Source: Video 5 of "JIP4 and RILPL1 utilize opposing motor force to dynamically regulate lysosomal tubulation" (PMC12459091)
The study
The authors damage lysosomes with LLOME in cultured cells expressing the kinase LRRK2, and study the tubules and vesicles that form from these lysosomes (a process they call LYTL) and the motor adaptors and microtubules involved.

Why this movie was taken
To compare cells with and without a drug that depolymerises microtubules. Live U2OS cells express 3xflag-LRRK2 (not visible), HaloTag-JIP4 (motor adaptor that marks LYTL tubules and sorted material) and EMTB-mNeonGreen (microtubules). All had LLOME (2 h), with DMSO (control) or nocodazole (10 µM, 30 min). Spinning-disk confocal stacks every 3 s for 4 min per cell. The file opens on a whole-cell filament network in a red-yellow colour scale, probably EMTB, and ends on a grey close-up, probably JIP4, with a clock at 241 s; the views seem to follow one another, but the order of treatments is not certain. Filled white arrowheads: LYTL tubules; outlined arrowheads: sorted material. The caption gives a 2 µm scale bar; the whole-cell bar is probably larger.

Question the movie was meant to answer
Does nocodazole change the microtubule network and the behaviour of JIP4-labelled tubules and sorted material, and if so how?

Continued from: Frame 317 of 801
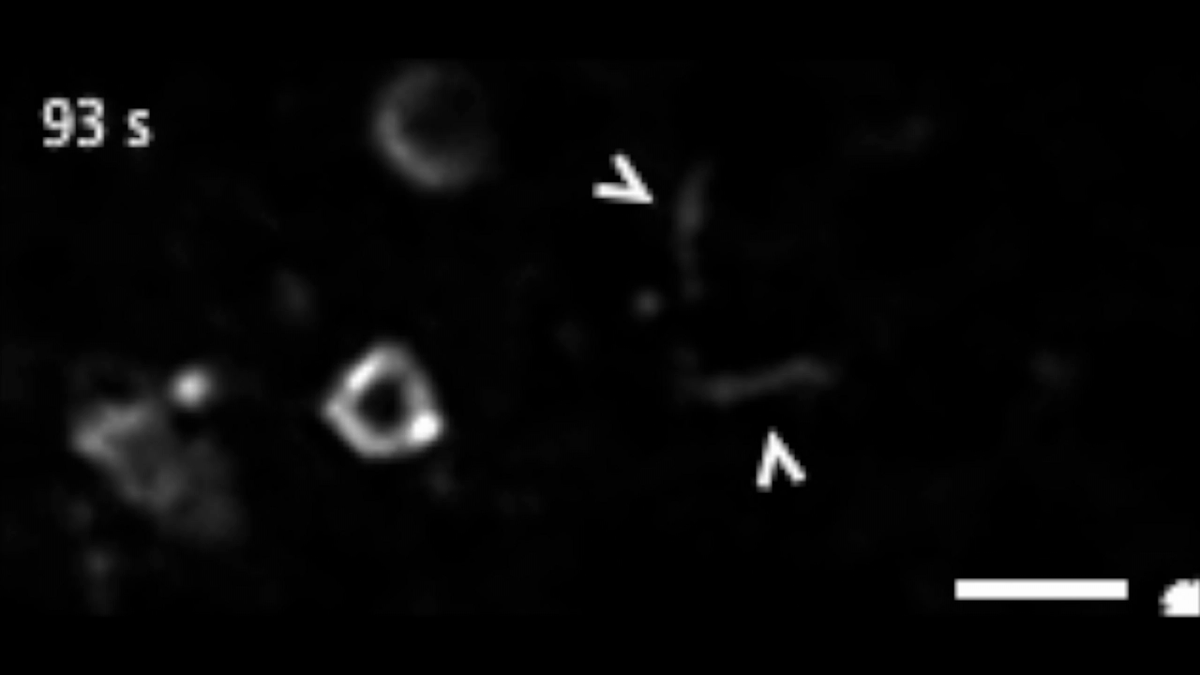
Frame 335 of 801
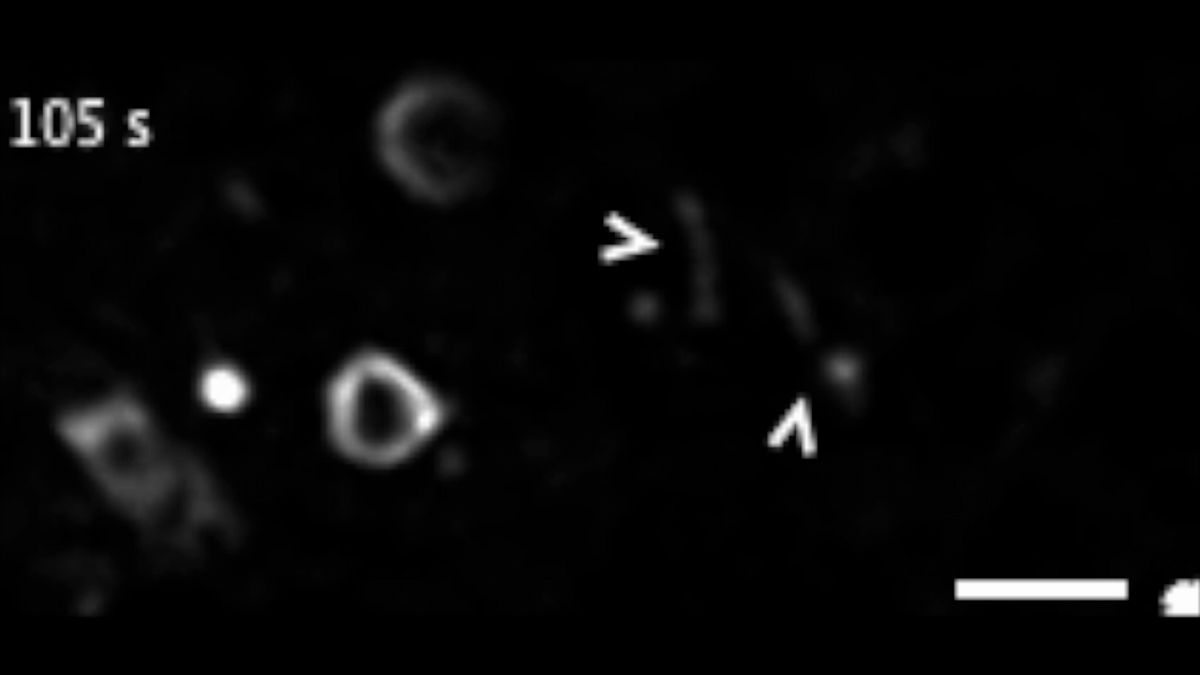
The stalled carrier breaks free of the junction, so sorted material is still being moved and reshaped a minute after release. At 96 s its strand kinks and a faint piece lies behind it; by 99 s its rear has swung forward more than 1 µm into a bend, while its front gains about 0.7 µm over 6 s. A rear hold giving way under tension would explain this, supporting the earlier idea of tethering or opposing pulls. The front then swings down. The strand is continuous at 102 s, but at 105 s a thin rod about 0.9 µm long and a compact JIP4-rich bead are separated by a dark gap. A gap in the coat at one time point does not establish a cut: JIP4 may have gathered into the bead and left a thin, JIP4-poor bridge.

The carrier that had turned off slowly reverses, both ends drifting back roughly 0.3–0.4 µm after 96 s while its length holds. Competing kinesin and dynein could do this, though slack tethers or track movement also could.

The parent lysosome's outward drift stops over this interval. It keeps a JIP4-rich corner, now slightly pointed, but no tubule grows.

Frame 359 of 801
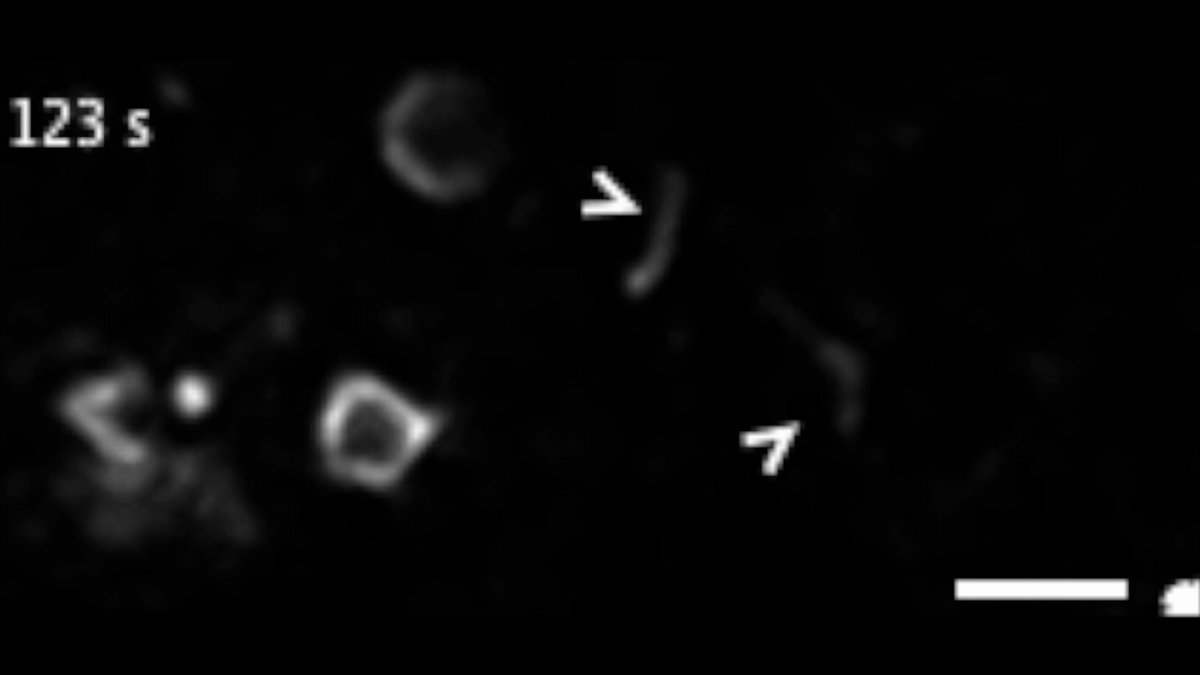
The released carriers keep changing shape without losing their tubular form, which shows that gaps in JIP4 do not always mean cuts. The gap between rod and bead seen at 105 s has refilled by 111 s, and the two still form one bent carrier at 123 s. The other carrier similarly breaks into beads at 108 s, then looks continuous by 114 s.

That carrier resumes its forward drift, about 0.5 µm in 15 s. Its rear then swings roughly 0.8 µm in 3 s onto the neighbouring spot, which is no longer separate, consistent with docking, fusion or simple overlap.

The parent lysosome, no longer drifting outward, becomes more angular and its JIP4-rich corner sharpens by 123 s, consistent with local pulling, but no tubule extends. Beside the cluster, the bright spot fades out again by 111 s and returns at 123 s, as it did earlier; a vesicle moving in and out of the imaged depth is the simplest reading.

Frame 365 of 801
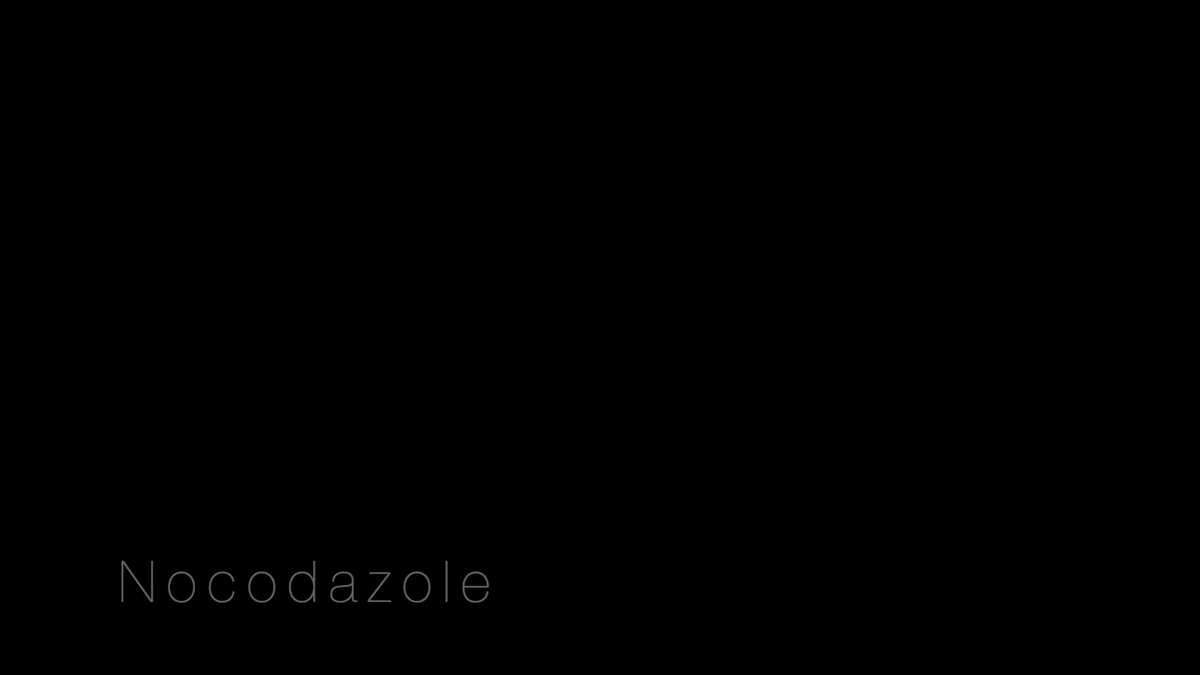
No cell is visible in this interval; the nocodazole label closes the DMSO control and opens the drug-treated part. In the control, one JIP4-positive tubule lengthened, left its lysosome and gave rise to carriers that moved, turned and changed shape until at least 123 s, while the parent lysosome drifted about 2 µm the same way without growing another marked tubule.

The drug now separates two steps. JIP4 recruitment through LRRK2-phosphorylated Rabs should not itself require tracks; for another phospho-Rab effector, RILPL1, nocodazole did not reduce its colocalisation with a lysosomal membrane protein (PMC10848721). Damaged lysosomes could therefore stay coated. If motors on microtubules supply the pulling force, tubule extension and directed carrier movement should fail, leaving only small, random motion. Tubules that persist need careful reading: nocodazole was present for only 30 min of the 2 h LLOME exposure, so some may have formed beforehand, and stable microtubules can resist the drug. EMTB in the treated cell must show how many tracks remain.

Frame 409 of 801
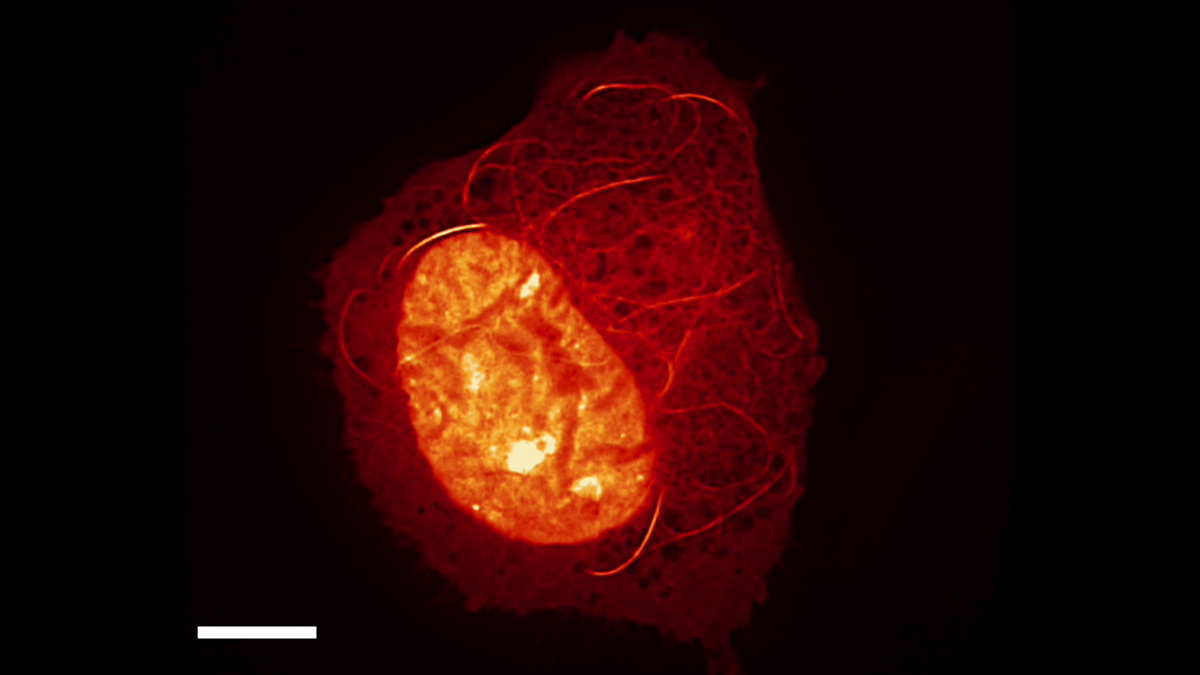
Nocodazole has removed most of this cell's microtubule network, leaving lysosomes and sorted carriers few tracks to use. In place of the control's dense mesh, EMTB marks a small number of long, curved filaments, some hugging the nucleus, and large areas of peripheral cytoplasm have none. These survivors are probably stable microtubules that exchange tubulin slowly, and EMTB binding itself may help protect them.

Most EMTB now lies free in the cytoplasm and is strongly concentrated in the nucleus, with brightest patches that are probably nucleoli. With its binding sites gone, this small, basic probe probably diffuses through nuclear pores and sticks to nucleic acids, so the nuclear signal is not nuclear microtubules. Dark round holes in the cytoplasm are organelles that exclude the probe; some could be lysosomes.

This is a different cell, so depolymerisation is inferred, not watched. Because tracks are depleted but not absent, any remaining JIP4 tubule or directed movement could depend on a local surviving filament.

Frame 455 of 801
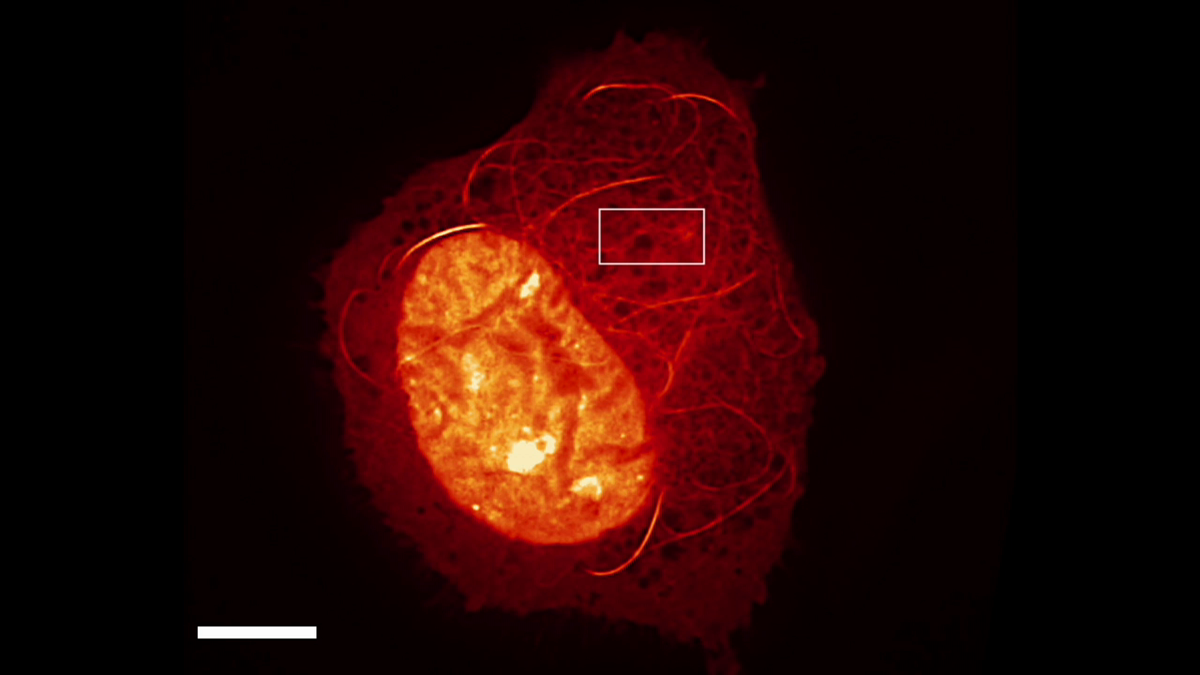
The surviving filaments and the free EMTB do not visibly change, and even fine details match exactly, so this is again a held image that cannot show whether the remaining microtubules are still shrinking.

The authors have outlined cytoplasm a short way from the nucleus where the loss of tracks is nearly complete. No long filament clearly crosses it, and the brighter survivors pass to either side, whereas the control area was crossed in many directions. Inside, EMTB is mostly diffuse around dark organelle profiles, one of which could be a swollen lysosome. Toward the outer end lies a small, faint, star-like focus, possibly the centrosome with short resistant microtubules, though a chance crossing of remnants is equally possible.

A JIP4-coated lysosome here would therefore have little for motors to pull along. If tubules still extend or carriers still travel, short remnants near that focus, or forces independent of microtubules, would need considering.

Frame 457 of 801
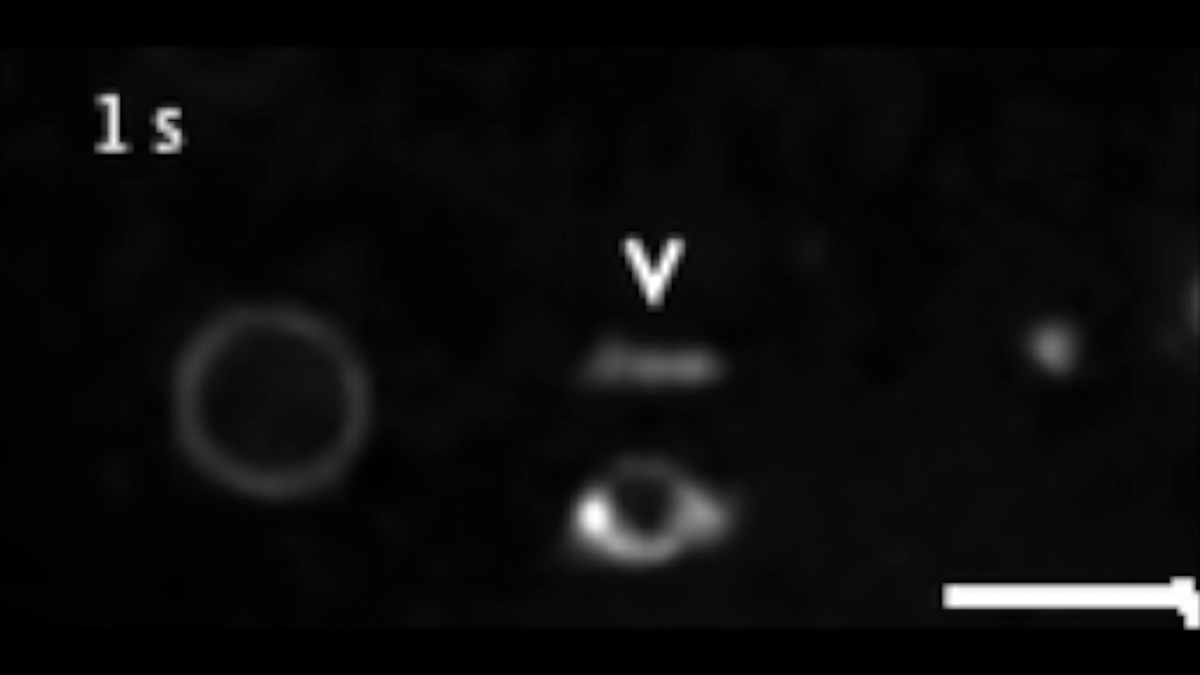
In the nocodazole-treated cell, damaged lysosomes still carry JIP4, so the coat can be present where most microtubules have gone. JIP4 forms a thin, even ring on one swollen lysosome about 1.6 µm across. On a smaller neighbour it is much stronger and gathered at two opposite poles, one intensely bright and the other drawn to a short point. That polarity may be a tubule-forming site, a leftover stub or an adjoining vesicle, but no long tubule extends from it.

The authors mark a separate rod about 1.1 µm long, lying near this lysosome without a visible link, as sorted material. Since recording starts only now, the rod could have been released before the tracks were lost or made afterwards. A compact JIP4 spot lies roughly where the faint EMTB focus was, so it may sit near short surviving microtubules, though the alignment is approximate. A single time point cannot show transport.

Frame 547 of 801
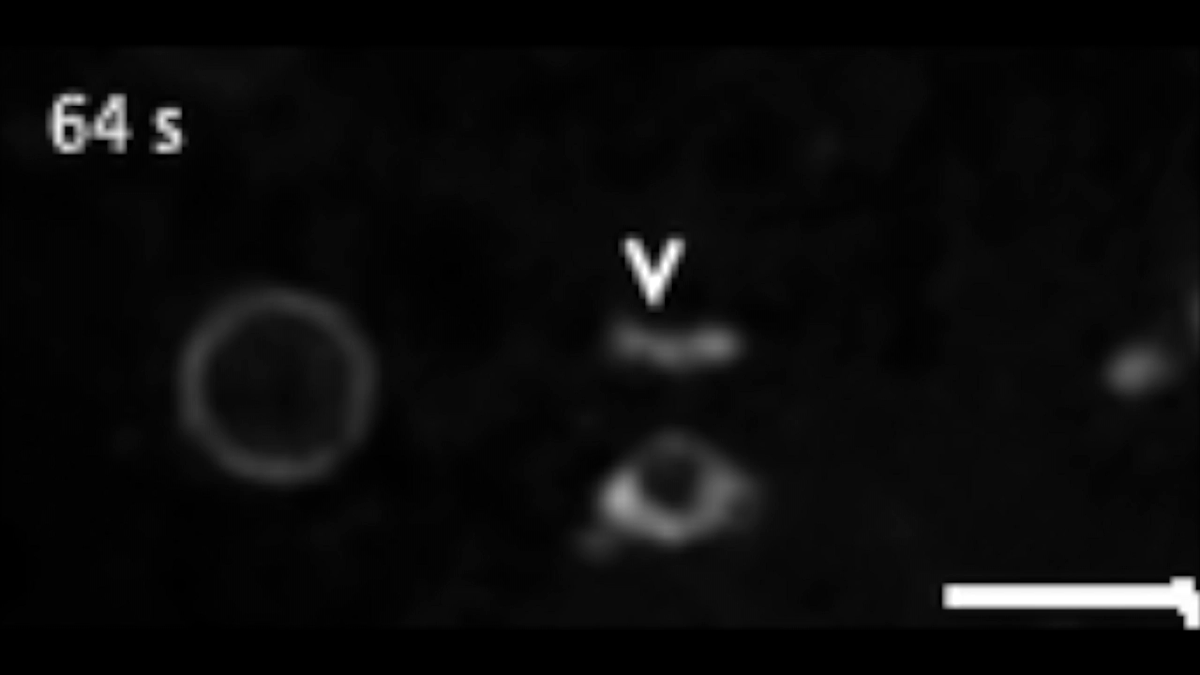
In the nocodazole-treated cell, the released carrier is nearly immobile, as expected if motors have lost the tracks they need for transport and pulling. The marked rod moves only about 0.25 µm in 63 s, and the lysosome below it shifts by a similar amount in the same direction, so much of this is probably shared drift of cytoplasm or cell. The rod keeps its length near 1.1 µm and only flexes into a shallow bend, without the stretching or rerouting seen in the control.

The strongly coated lysosome extends no tubule, and its JIP4 dims by about a third at both poles by 55–64 s. The rod and the swollen lysosome do not dim, so general bleaching is not the cause; this lysosome may have shed some JIP4 or moved slightly out of focus. Its pointed pole rounds at 22 s and sharpens again by 31 s, while a faint JIP4 spot appears beside the brighter pole at 22 s and remains there; it could be a small bud or a vesicle entering focus.

Motion is not abolished: the compact JIP4 spot nearer the possible EMTB focus gains under 0.2 µm from 10 to 61 s, then jumps about 0.3 µm in 3 s (0.1 µm/s), perhaps along a surviving microtubule or by random motion.

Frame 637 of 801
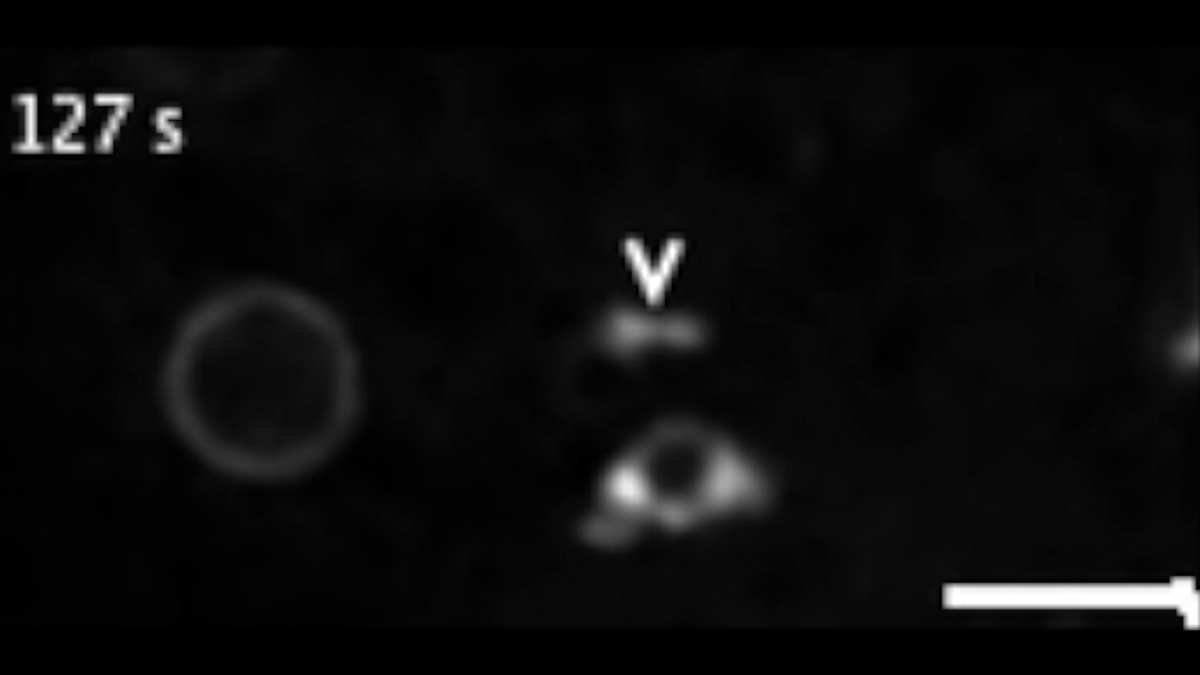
In the treated cell, the damaged lysosome keeps its JIP4 coat but cannot turn it into a tubule, which fits JIP4 recruitment continuing while motors lack tracks to pull along. The coat that had dimmed recovers by about 73 s and both poles are bright at 127 s, the pointed one somewhat above its starting level. JIP4 may have returned from the cytoplasm, or the lysosome may have come back into focus. The small spot beside the brighter pole stays against the lysosome for the whole 63 s, so a stalled bud or docked vesicle is more likely than one passing by.

The released carrier moves only about 0.3 µm. It shortens from roughly 1.1 to 0.9 µm and, by 106 s, becomes two JIP4-rich beads with a narrow middle. A membrane tubule no longer held under tension could relax this way, but it does not visibly divide. Neighbouring organelles now drift in slightly different directions, favouring local random motion over the shared drift suggested earlier.

The compact spot is the exception. It continues outward another 0.4 µm or so by 82 s, making about 0.7 µm in one direction in little over 20 s, then lingers at the edge of the field. A short run on a surviving microtubule would fit, but one run cannot be told from chance movement.

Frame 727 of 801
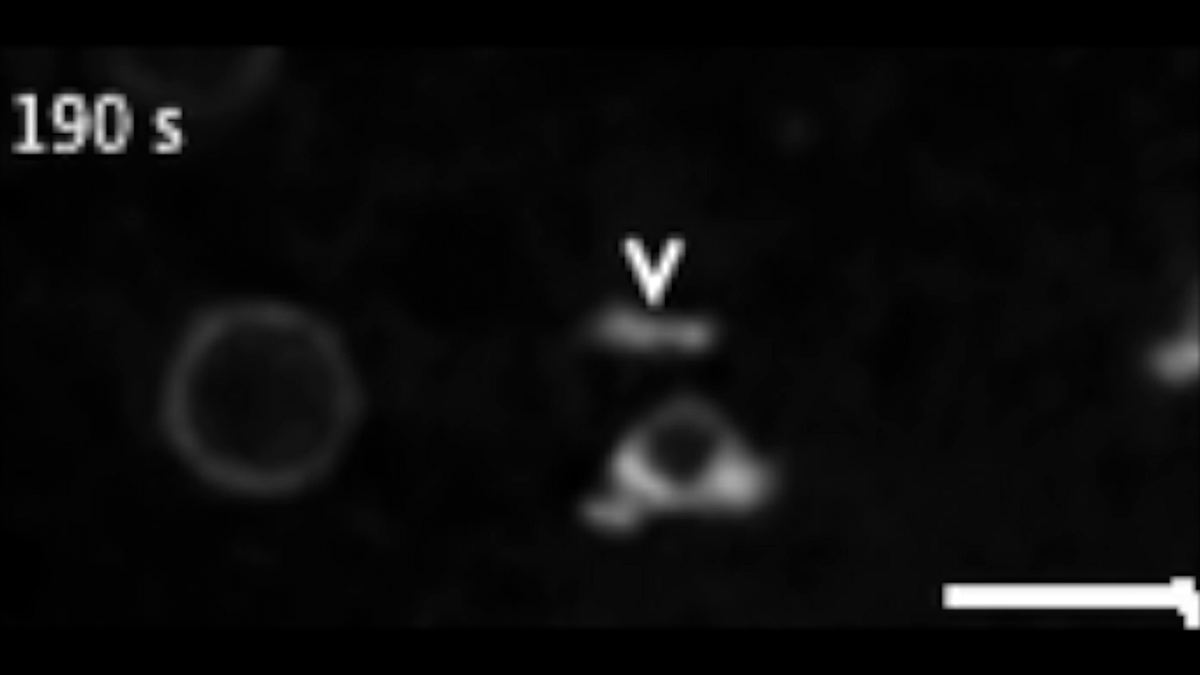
In the treated cell, the damaged lysosome redistributes its JIP4 without extending a tubule, so coat rearrangement alone does not draw out membrane here. The pole that was brightest at 127 s loses about a quarter of its signal by about 157–163 s, and by 181–190 s the opposite, pointed pole equals or slightly exceeds it, with a JIP4-rich crescent along the rim between them. Total JIP4 on the lysosome stays about the same, so it probably shifted along the membrane or exchanged, though slight rotation or focus change could contribute. The attached spot stays in place, still neither growing nor leaving, as expected for a stalled bud or docked vesicle.

The released carrier makes almost no net progress in 63 s, only tilting slightly. It returns to about 1.1 µm and its two beads become less distinct, so the earlier shortening was probably a reversible fluctuation rather than lasting relaxation. The two lysosomes shift roughly 0.15 µm in opposite directions, and the compact spot drifts a little back into the field, so its outward run was not sustained. Small, reversing movements like these fit organelles jostled in cytoplasm with few tracks. A faint JIP4-coated ring comes into view beyond the swollen lysosome from about 145 s, so weakly coated lysosomes also still drift slightly in position or depth.

